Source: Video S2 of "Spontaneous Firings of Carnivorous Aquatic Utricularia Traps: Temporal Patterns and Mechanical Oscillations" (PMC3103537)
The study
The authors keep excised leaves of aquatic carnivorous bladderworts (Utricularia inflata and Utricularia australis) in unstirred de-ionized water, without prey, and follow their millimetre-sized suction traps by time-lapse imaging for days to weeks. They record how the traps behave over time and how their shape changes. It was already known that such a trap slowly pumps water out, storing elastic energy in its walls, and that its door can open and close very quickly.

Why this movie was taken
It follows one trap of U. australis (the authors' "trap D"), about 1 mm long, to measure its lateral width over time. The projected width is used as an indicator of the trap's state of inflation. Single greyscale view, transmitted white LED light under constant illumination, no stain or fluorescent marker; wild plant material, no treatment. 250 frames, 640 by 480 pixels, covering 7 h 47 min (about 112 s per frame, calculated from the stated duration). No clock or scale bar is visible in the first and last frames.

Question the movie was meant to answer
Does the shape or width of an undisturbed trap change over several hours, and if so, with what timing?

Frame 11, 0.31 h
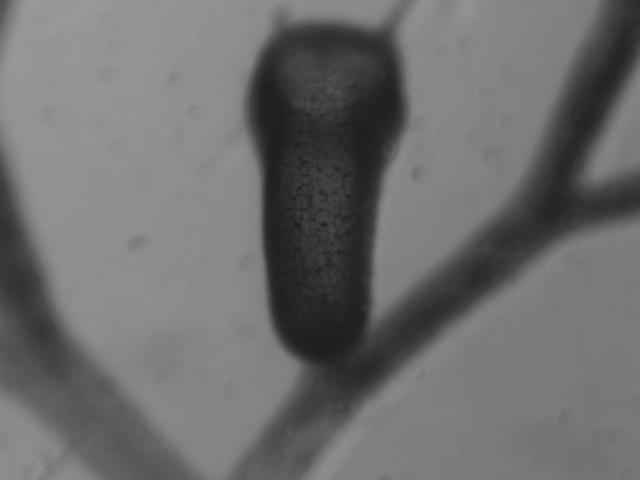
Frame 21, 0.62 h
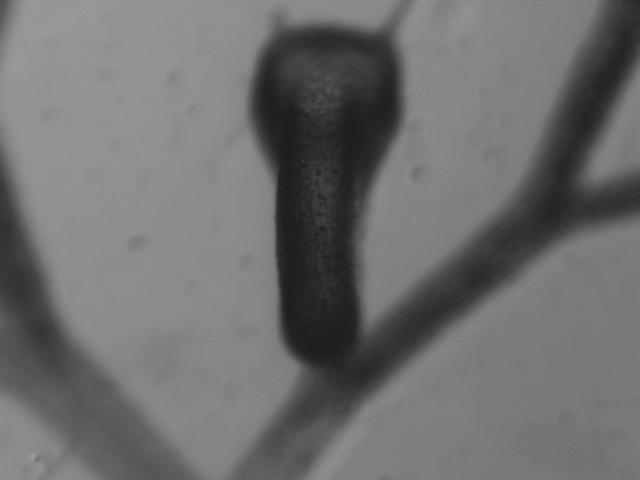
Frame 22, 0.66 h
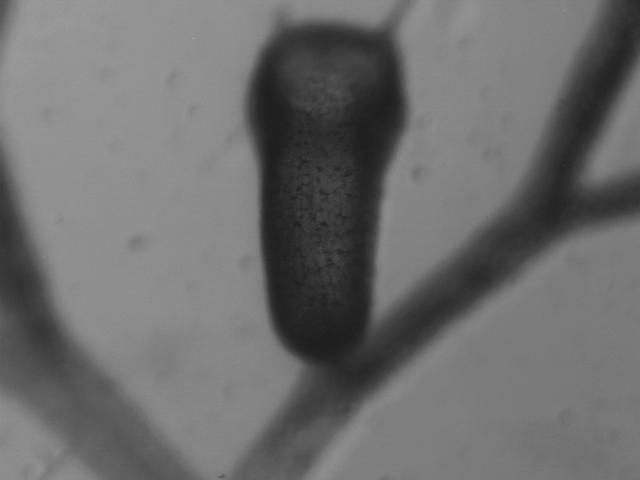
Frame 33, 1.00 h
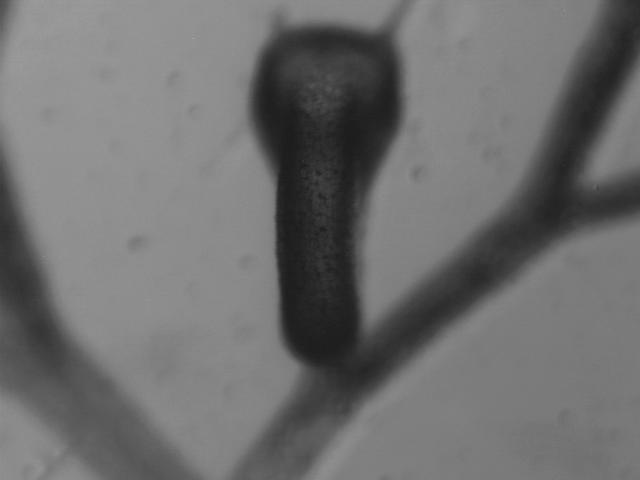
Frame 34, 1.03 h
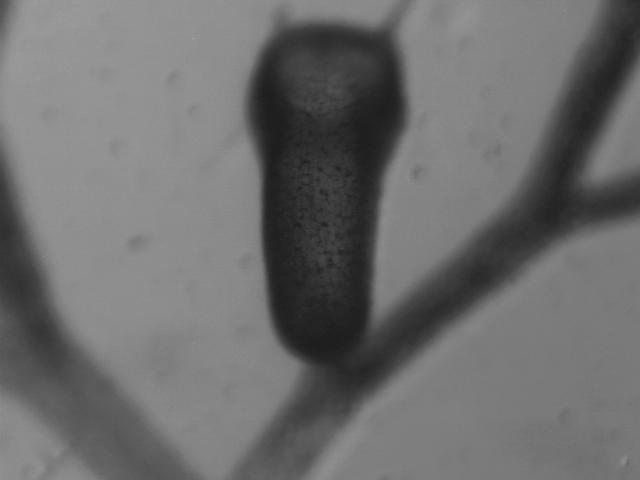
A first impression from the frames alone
Two bursts of exactly four firings, each starting from a hold and ending in a hold. The frames show refills first at frames 11, 22, 34, 45, then 164, 175, 186, 197, and none in the roughly 3.7 h between or the last 1.7 h. Each burst starts from a plateau, runs through three quick reload-and-fire cycles, then stops. Bursting traps are described in other work (cited in the notes), but a repeated count is not explained by pumping to a fixed threshold. Inference: the first firing may put the door or wall into a state that is easier to buckle and that fades or is used up after a few cycles. Two bursts cannot show that four is a fixed number, and the first frame cannot exclude earlier firings before recording.

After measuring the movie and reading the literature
Bladderwort trap fires in bursts of four
One undisturbed bladderwort trap fired four times in quick succession, waited almost four hours and fired four more times, as the source paper already reports; its text does not mention that in both bursts the last reload took longer than the three before it.

What could not be tested comes first: nothing here measures pressure or door state, no firing was triggered by hand during a hold, and there is one bursting trap with two bursts.

The observation is correct. Eight of eight listed refills are there and no others, at frames 11, 22, 34, 45 and 164, 175, 186, 197. Each is about 28 px against noise of 0.11 px, without repeated frames or meaningful drift. Intervals inside bursts are 11-12 frames; the quiet stretches are 3.7 h and at least 1.65 h.

Each burst opens from a deep hold (77.6 and 79.4 px), while later firings come at 82-84 px. After the last firing of each of the two bursts, the trap stays at or below its in-burst firing width for 3.27 h and at least 1.2 h without firing. Pumping to one fixed width cannot do this, so something depends on recent firing. What that is remains inferred.

The source paper already has all of this. Fig 9 is this trace, with two bursts of four. Fig 4 follows trap D for ten days in bursts of 3 or 4. The authors propose that firing lowers the door's buckling threshold for a time, and test this on 53 bursts (Fig 12). The reader restates that idea. Of 28 burst sizes I read from Fig 4B, 13 are four and 11 are three; the variance is far below that of random stopping. The axis ends at 10 h, so the few larger counts may be merged bursts. Four is typical, not fixed. Video S1, of another species, shows no comparable burst in seven countable regions.

One detail goes beyond the text, and it is weak. In 2 of 2 bursts the last reload took longer than the others, by width (1.19 and 1.29 times the mean), area, lower body and head. The paper treats deflation time as a trap constant. But in burst 1 the difference is small and absent from the first three steps, and by whole-image projection the first reloads are slower still. Weaker pumping, more leak or wall relaxation would all fit; I do not choose between them.

The nearest other paper opened, the review PMC4717191, says existing triggering hypotheses do not explain bursts and suggests variable door seating. I found no report of per-cycle slowing, but two older sources could not be read. Verdict: true, well observed, already in the source paper.

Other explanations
1. Fixed width threshold with continuous pumping: contradicted in 2 of 2 bursts. 3%.
2. Memory in pump or leak: the last reload is longest in 2 of 2 bursts by width, area, lower body and head. Against: in burst 1 it starts at normal speed; projection ranks first reloads slowest; width still passes the earlier firing width, so something else must also change. 20%, alone or with the door.
3. Wall viscoelasticity (the same width meaning less suction after a slow deflation or a long hold): slow creep in holds, -0.8 to -1.6 px/h in the holds after each burst and -0.17 px/h in the short opening one, and slow starts after long holds. Against: no pressure measured. 25%, may combine.
4. Door edge reseats differently after each firing (the 2015 review): independent reseating should scatter burst sizes, unlike Fig 4B. 10%.
5. Constant stopping probability: disfavoured by Fig 4B. 2%.
6. Rotation, focus or splice: no sign of it, though rotation of the trap itself cannot be wholly excluded from a single projected view. 2%.
Figures overlap where causes can combine.

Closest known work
PMC3103537 (opened, source) is nearest and identical in observation and main hypothesis, with more data. Left over: only the slower last reload, 2 of 2 bursts in one trap.
PMC4717191 (opened, passages): review naming metronomic, random and bursting traps; says existing triggering hypotheses do not explain bursts, suggests variable door-edge position.
PMC5608911 (opened, passages): bursts in other Utricularia species, filmed every 5 min; no per-cycle reload rate seen.
PMC4846995 (opened, passages): trap electrical activity, no link to firing bursts seen.
PMC8707321 (opened, passages): only a reference-list match.
PMC3157100: tried, not in the open collection. Adamec's Aquatic Botany papers were seen only as citations, not read.

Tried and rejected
Fixed width threshold. Constant stopping probability, on hand-read Fig 4B counts. Exactly four as a fixed number (Fig 4). Drift, repeated frames, brightness change. Link between reload rate and waiting time in Video S1: no consistent relation, at low magnification in non-bursting traps. The claim that the last reload is slow by every measure: rejected, since projection and the first three steps disagree.

